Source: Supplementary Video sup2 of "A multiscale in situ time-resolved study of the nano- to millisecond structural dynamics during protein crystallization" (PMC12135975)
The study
The authors mix purified proteins with multivalent salts in heavy water (D2O) and follow crystallization with microscopy, light scattering and neutron methods. No cells are involved.

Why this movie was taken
It is the optical microscopy record of human serum albumin (75 mg/ml) with 4.5 mM LaCl3 in D2O, used to measure the 2D-projected area of individual crystals over time. This appears to be the plain version; a separate file has highlighted outlines. Bright-field transmission, 10x objective, no stain or fluorescent marker; single panel. The sample sits in a cavity slide under a cover slip, not fully sealed. The paper says air bubbles are present in the observation area. Images were acquired every 30 min; every tenth was analysed, and whether the video shows every acquisition is not stated. No clock or scale bar is visible in the first and last frames.

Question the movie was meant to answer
When and where do crystals appear in the solution, and how does the size of each change with time?

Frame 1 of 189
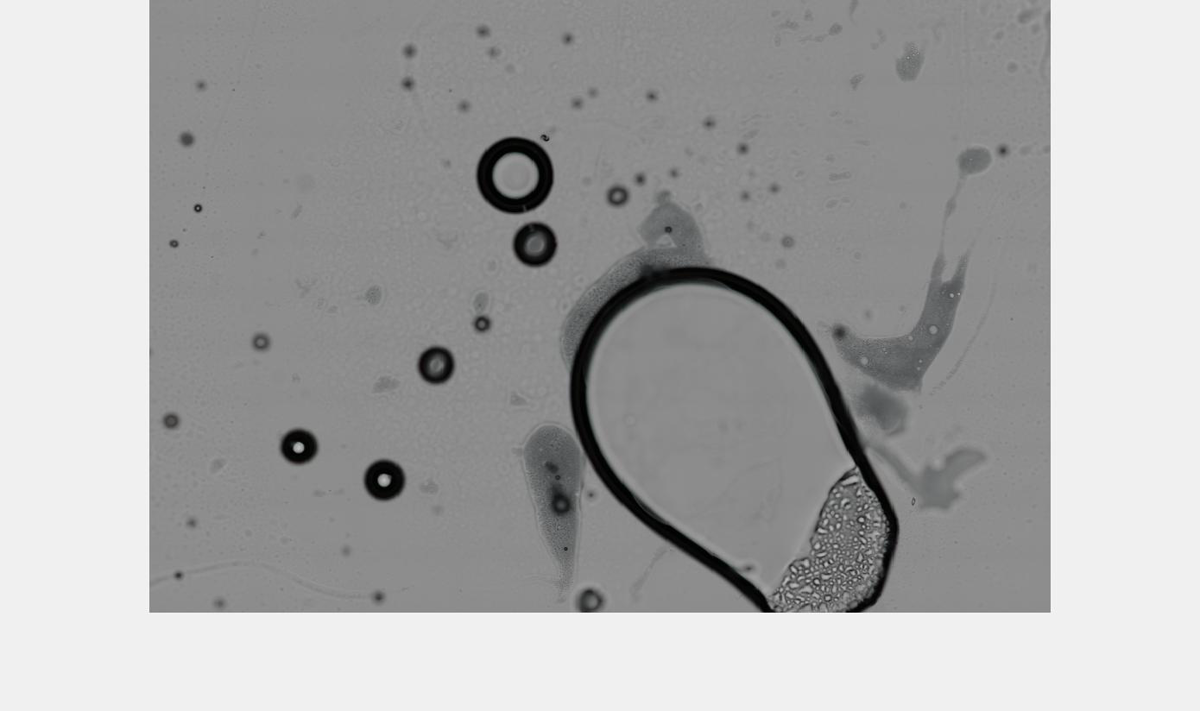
Human serum albumin is a folded, mostly helical blood protein that carries a net negative charge near neutral pH, so its molecules normally repel one another and stay dissolved. Trivalent metal ions change this: they bind surface carboxylates, reduce or invert the charge, and can bridge neighbouring molecules. Bridging builds much of the β-lactoglobulin crystal with yttrium, whereas albumin crystals with yttrium are reported to be held mostly by direct protein-protein contacts (PMC10698144), so lanthanum here may act mainly by removing repulsion. The resulting attraction can produce clusters, a protein-rich liquid or ordered crystals. The experiment asks when and where albumin makes that last step, and how fast each crystal then gains projected area as it draws protein from solution.

At the start, albumin has formed no recognisable crystal: nothing in the field has straight edges and sharp corners. It may not be uniformly mixed, though. Smooth-edged, finely granular grey patches, some drawn out into tails, lie in the solution and against the large bubble, and are probably protein-rich dense phase or amorphous aggregate wetting the glass; bright-field contrast alone cannot tell which. The thick dark rims mark air bubbles, whose interfaces could adsorb albumin or, in this incompletely sealed slide, shift as water evaporates. The mottled pocket at the large bubble's narrow end is probably small liquid droplets on glass rather than crystals.

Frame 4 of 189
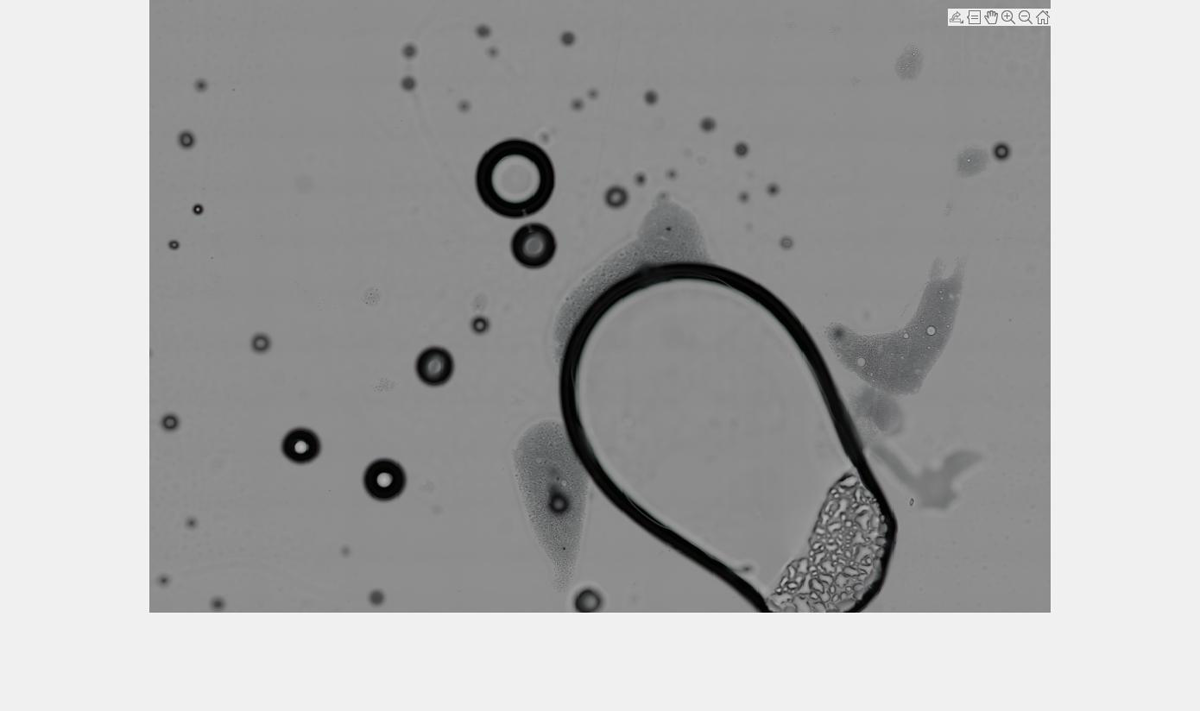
Albumin's grey patches now behave like a viscous, protein-rich liquid that relaxes under surface tension, which weakens my earlier alternative of a rigid amorphous aggregate. The hole in the patch on top of the large bubble has nearly closed, the lower-left patch has become broader and rounder, and the thread linking the right-hand patch to its small neighbour has broken up. Thin strands and many small patches have faded or vanished, so some dense material is probably redissolving or merging as albumin and lanthanum even out; a focus change could explain some fading, but not the closed hole. Fine granules persist inside the larger patches, perhaps droplets of dilute phase.

In the bubble's narrow end, droplets have merged into fewer, larger ones, and the bubble has widened slightly, probably through gas exchange or evaporation. No faceted crystal is visible: albumin is rearranging in a disordered state, and crystal nucleation, if under way, remains below what this objective resolves.

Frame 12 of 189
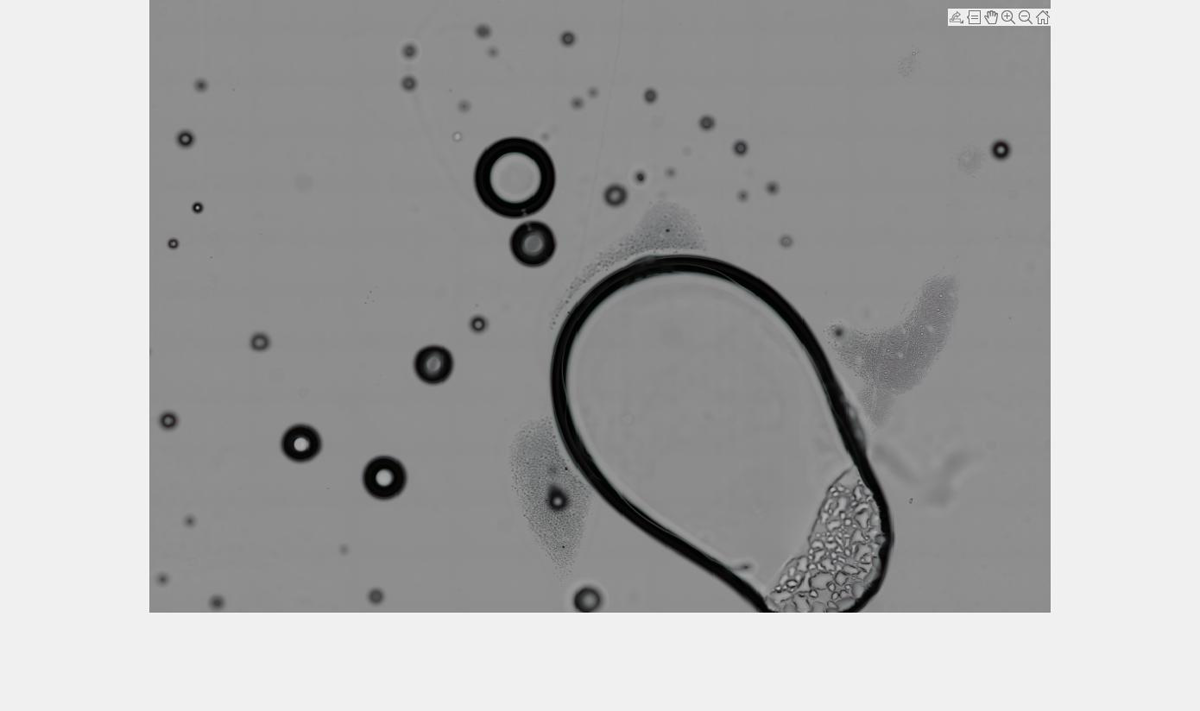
Albumin's protein-rich patches are now breaking up in place, probably because the dense phase is losing protein to the surrounding solution. Their even grey has thinned gradually into fields of separate specks, the right-hand patch losing about a third of its contrast, and the two small patches at upper right are reduced to faint traces. The large patches largely keep their outlines rather than rounding up, so surface-tension relaxation, which I stressed earlier, is not the main process here. The granules outlast the film around them, so they are more likely dense droplets or particles than the dilute-phase droplets I suggested. A film dewetting into droplets on the glass could look similar.

Along the bubble's upper left, the albumin layer has shrunk to a row of specks with a clear strip beside the rim. The bubble has also widened slightly, so it may be displacing or locally diluting this material.

The first crystal is almost certainly now growing: a bright point appears beside the ring-shaped bubble around frame 8 and enlarges steadily to a tiny disc, still without resolvable faces, in clear solution away from any patch. Patch thinning had begun before it was visible, so uptake by crystals did not start that loss; mixing of an initially uneven solution probably did.

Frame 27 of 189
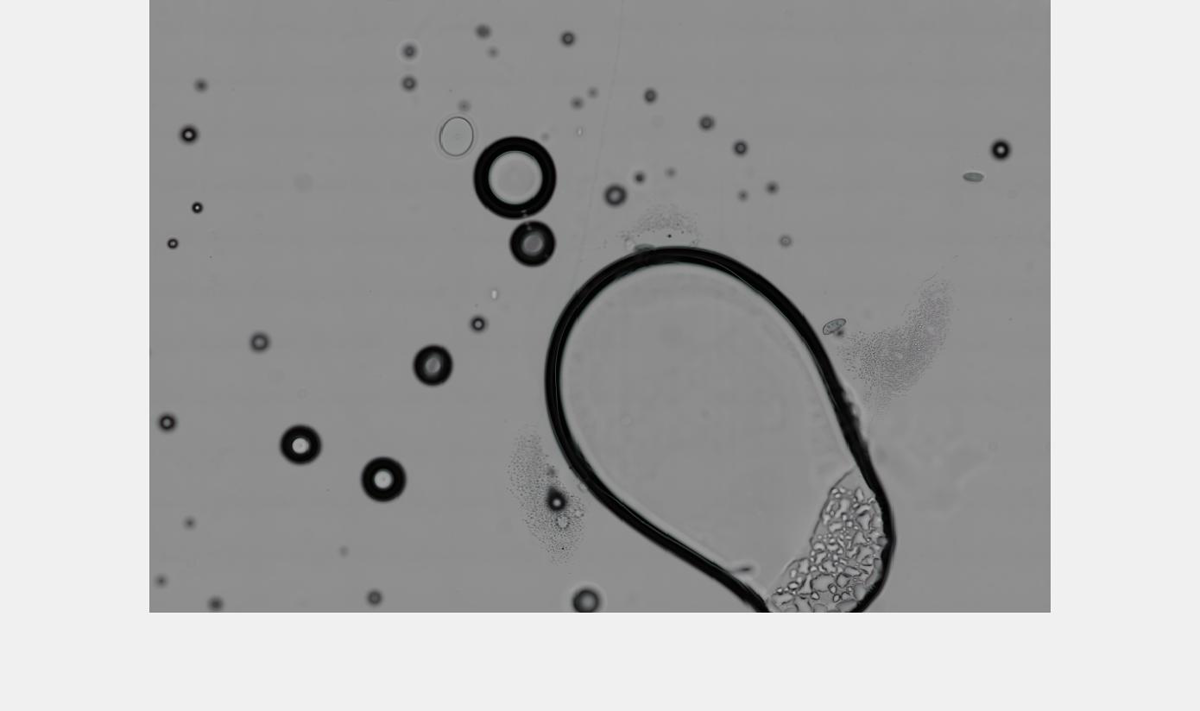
Albumin has crossed into what is almost certainly sustained crystal growth: isolated bodies now enlarge steadily while the protein-rich patches thin to sparse specks. The largest, beside the ring-shaped bubble, has grown from a tiny disc into a thin-walled oval. Darker, spindle-shaped bodies have appeared near the right-hand patch's tip, by the large bubble's upper rim, and where a faint patch vanished at far right. They are probably similar plates seen face-on and edge-on. Their persistent pointed shapes argue against liquid droplets, which would round up.

The others follow the first crystal by several frames, including small ones in the lower-left patch and tiny new specks, so nucleation is staggered.

Patch loss and crystal growth now overlap, which fits growing crystals lowering dissolved albumin and drawing more protein from the dense phase. The timing is a caution: the right-hand patch fades more slowly now than before crystals had any size, so much of its early loss was probably remixing rather than crystal uptake, and dewetting is not excluded. The largest crystal also grows away from any visible patch, so direct contact is not required. The large bubble keeps widening, and may also displace material at its rim.

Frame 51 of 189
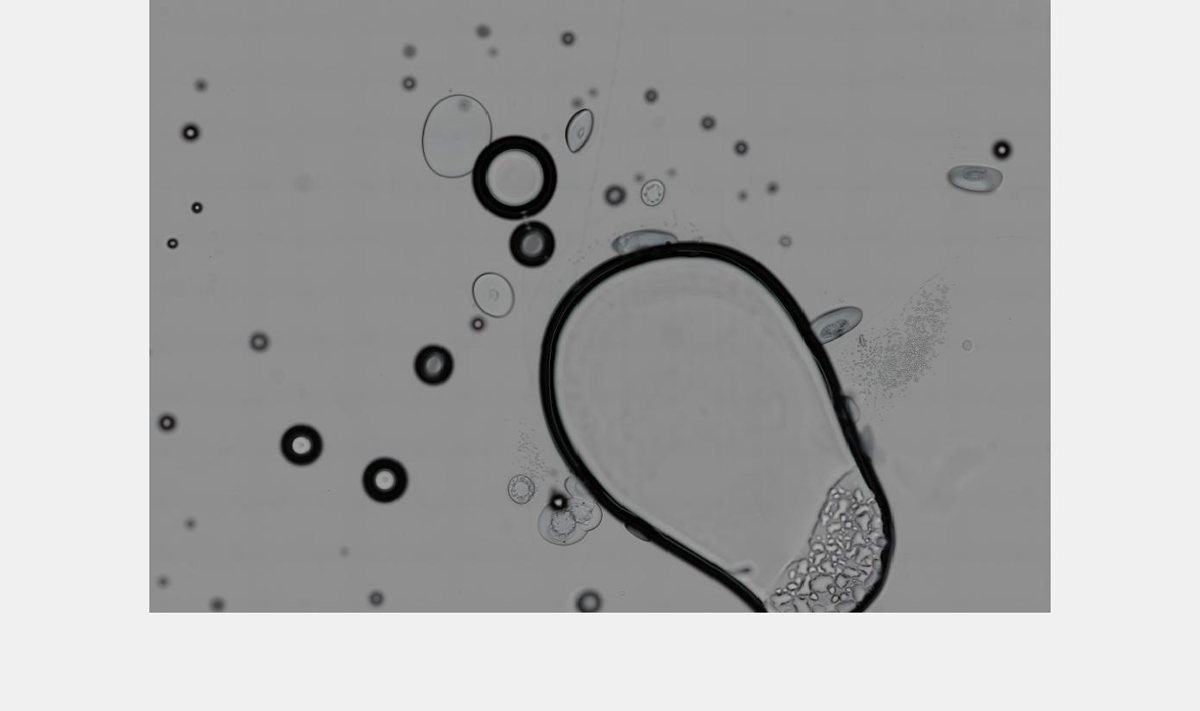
Albumin is now mainly enlarging existing crystals, while occasional new ones still nucleate. The oval plate beside the ring-shaped bubble has roughly doubled in diameter, about fourfold in projected area, without moving, so it is probably resting on or attached to the glass. Several younger crystals have gained a similar length, including the edge-on bodies at far right and by the large bubble. Size therefore mostly reflects birth time, which suggests that attachment at the crystal surface, rather than local depletion alone, limits growth. The largest plate's edge advances about a fifth more slowly by the end of the interval, so supersaturation probably remains high but is already beginning to fall.

The dense specks have largely vanished around the lower-left crystal cluster and dwindled above the bubble. This supports the dense phase feeding growth, although some specks were probably engulfed: several crystals carry a ring of granules at their core, absent from the largest, which grew in clear solution. Those rings could instead be defects from early growth. A new crystal has appeared above the bubble, others along its flanks, some now meeting its rim.

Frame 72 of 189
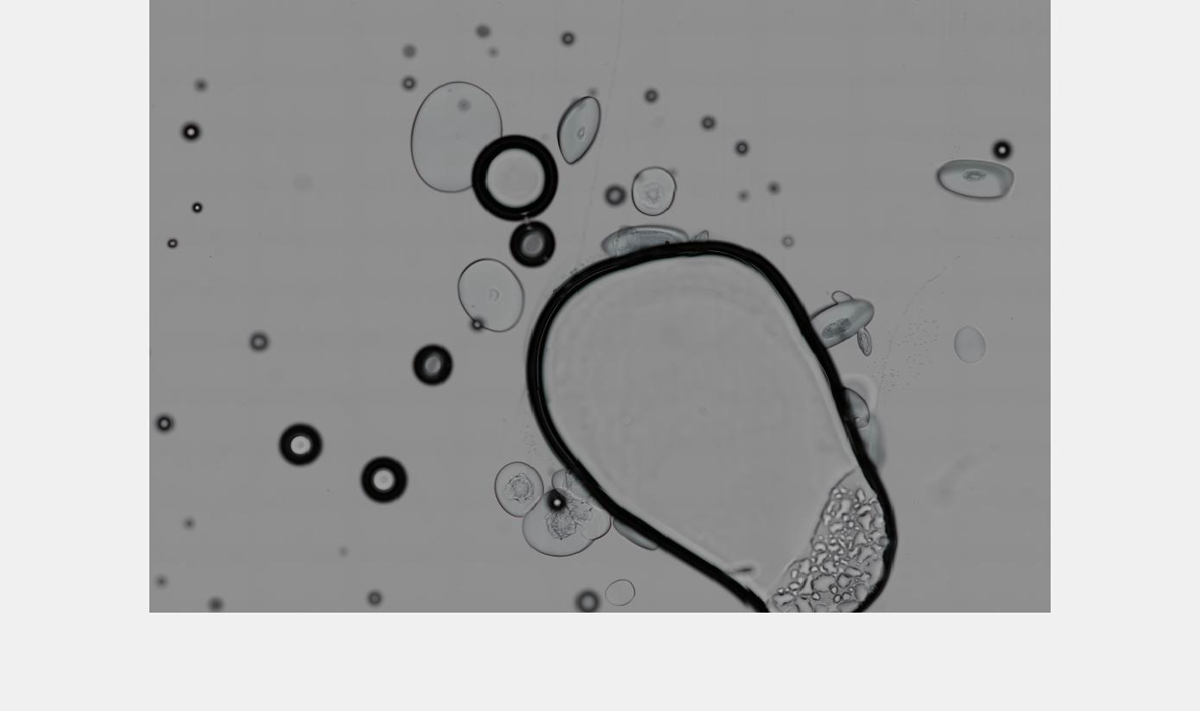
Albumin has nearly used up its visible dense reserve while crystals keep growing. The right-hand field of specks dwindles quickly to a few faint dots, including specks touching no crystal, so they probably redissolve as crystals lower the dissolved protein. Old and young crystals add about the same width: the largest plate and the recent one beyond the specks each gain nearly a third of the largest plate's former diameter. This size-independent advance strengthens attachment at the crystal surface as the limiting step. The largest plate's advance per frame is about a third lower than in the previous interval, so supersaturation is probably falling.

Nucleation has not stopped: a new clear plate appears below the bubble, and another small crystal emerges on the one at its right flank. The granular rings do not grow with their crystals, so they mark early growth, but they are not fixed. In the lower-left cluster separate granules merge into a rough network, and in the crystal above the bubble the ring contracts to a small star. This favours engulfed dense or liquid material being consumed or filled in over frozen growth defects. In the lower-left cluster, neighbours now meet or overlap, which will complicate individual area measurements. The large bubble still creeps leftward.

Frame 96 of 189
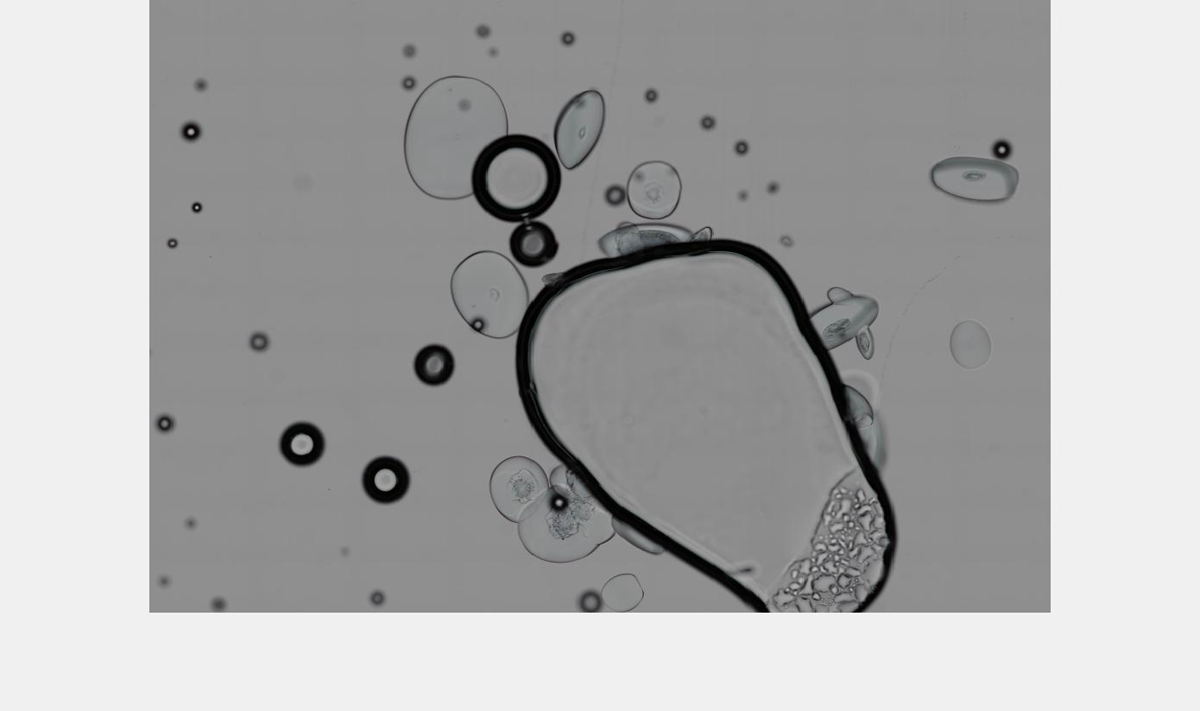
Albumin crystallization is shifting from feeding on a dense reserve to drawing down what remains dissolved. The last right-hand specks and the faint smear below them disappear, leaving only a thin broken line along the former patch's inner margin; this is either residue that does not redissolve or a mark on the glass. Crystal widening, already slowing, slows further. The largest plate gains only about a seventh of its diameter, roughly half its earlier advance per frame, as expected if supersaturation is falling, although dissolved albumin itself cannot be seen.

Plates of very different size still add nearly equal widths, so surface attachment remains the likely limiting step, now with a weaker driving force. Projected area therefore rises unequally: the largest plate gains about a quarter, while the youngest below the bubble at least doubles and becomes more angular, its lower edge now leaving the field.

Nucleation has become rare but has not ceased. One small pointed crystal emerges at the bubble's upper-left rim, where specks lingered. The advancing interface may have collected dense material or adsorbed albumin there. The bubble now meets the neighbouring left-hand plate, which could obstruct that plate's growth or hide its edge.

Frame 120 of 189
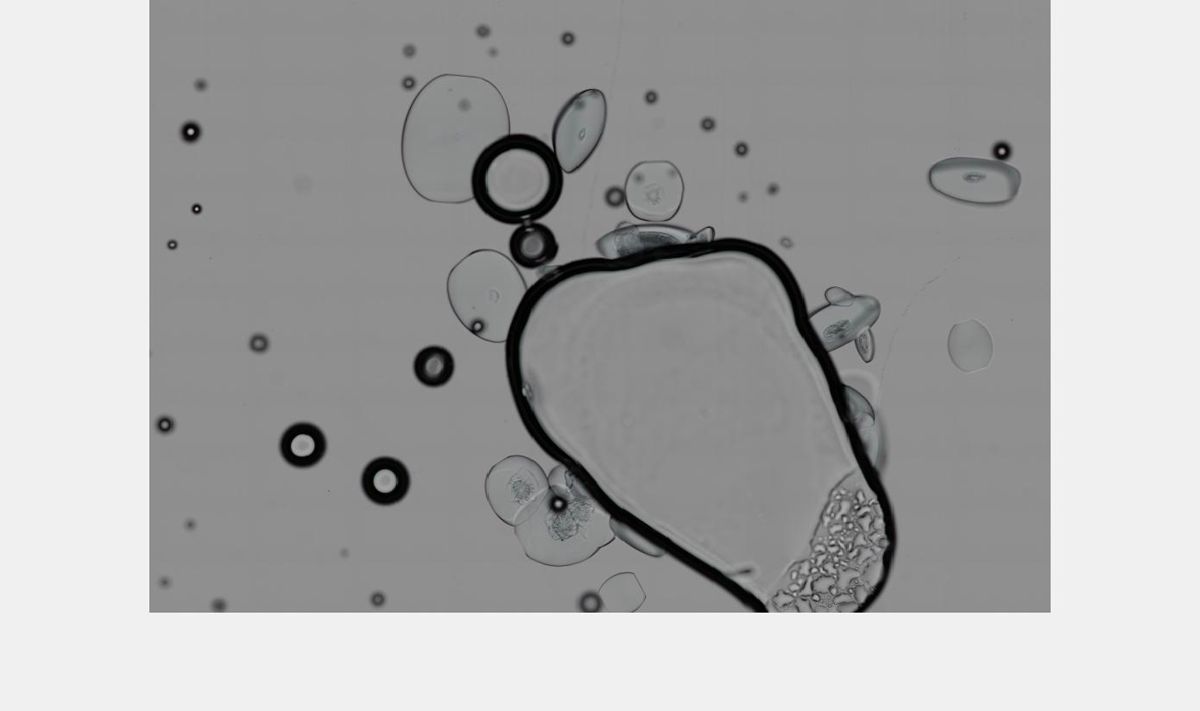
Albumin's crystals are nearing the end of their growth, probably because dissolved protein is approaching its solubility limit. The largest plate gains only about 4% in diameter, roughly a third of its advance over the previous, equally long interval. The small plate at far right adds a slightly smaller width, yet its projected area rises by about a sixth against roughly a tenth for the largest. This supports a shared fall in supersaturation, although impurities blocking attachment sites could also contribute.

No clear new crystal appears, as expected because nucleation is more sensitive to supersaturation than growth. Several plates develop flatter edges and clearer corners, including the round one above the bubble, probably because slower attachment lets slow-growing faces dominate.

The bubble keeps advancing leftward, but its rim now bends inward beside the crystals above and on its right flank, suggesting that they pin it. It leaves a small particle behind its left rim and partly hides the latest pointed crystal, so areas there are unreliable.

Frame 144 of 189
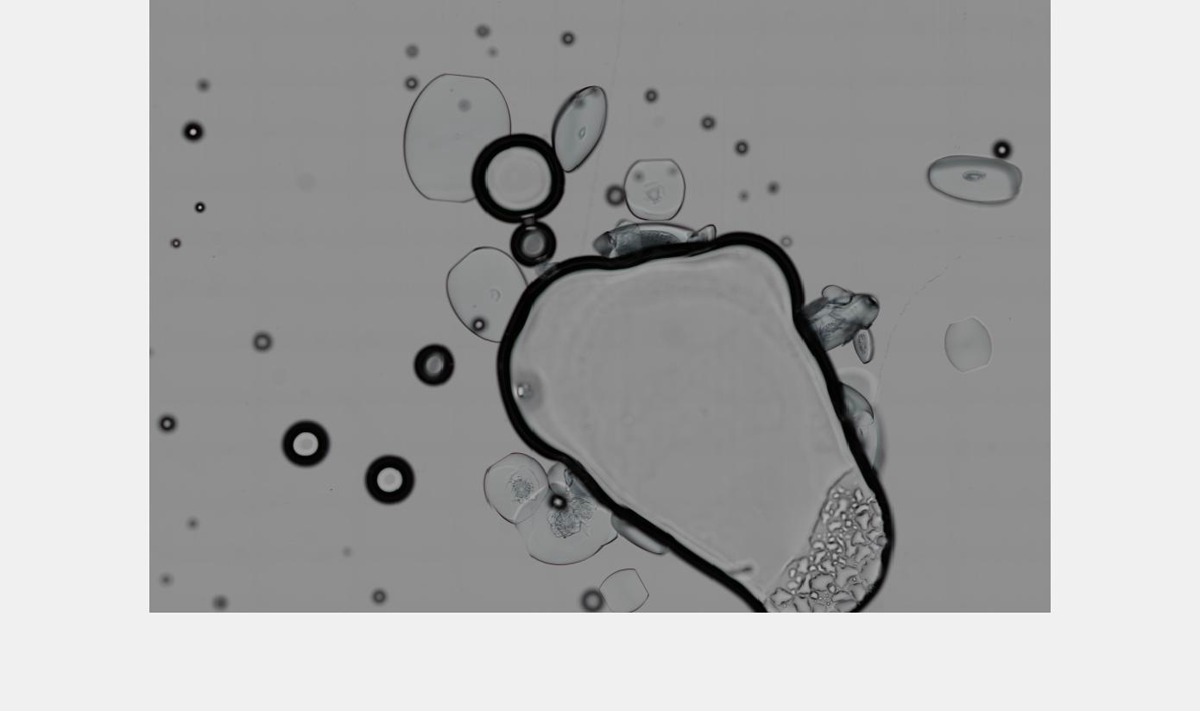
Albumin crystal growth has nearly stalled, consistent with the solution approaching its solubility limit. The largest plate gains only about 1% in diameter, and the isolated plate at far right at most a few percent, close to measurement uncertainty. No clear new crystal appears.

The main change is now in crystals touching the large bubble. The one on its right flank is clear at frame 122 and crossed by dark streaks at frame 123, then darkens further in steps; later the crystal above the bubble darkens toward its left tip, while isolated plates stay clear. Such sudden onset looks like cracking rather than slow change of the whole lattice. Protein crystals hold much solvent in their lattice and can crack when dried (PMC6126552), so dehydration at the gas contact probably contributes. Both had touched the bubble long before without visible damage, so contact alone is not enough; accumulating water loss or stress from the pinned interface could supply the rest. Bright-field cannot separate these causes, or show whether order is lost.

The bubble bulges further between its crystal pinning points and leaves the left-hand particle well behind its rim, now with a halo that is probably retained liquid. Continued evaporation could drive this, and would slowly concentrate the remaining solution.

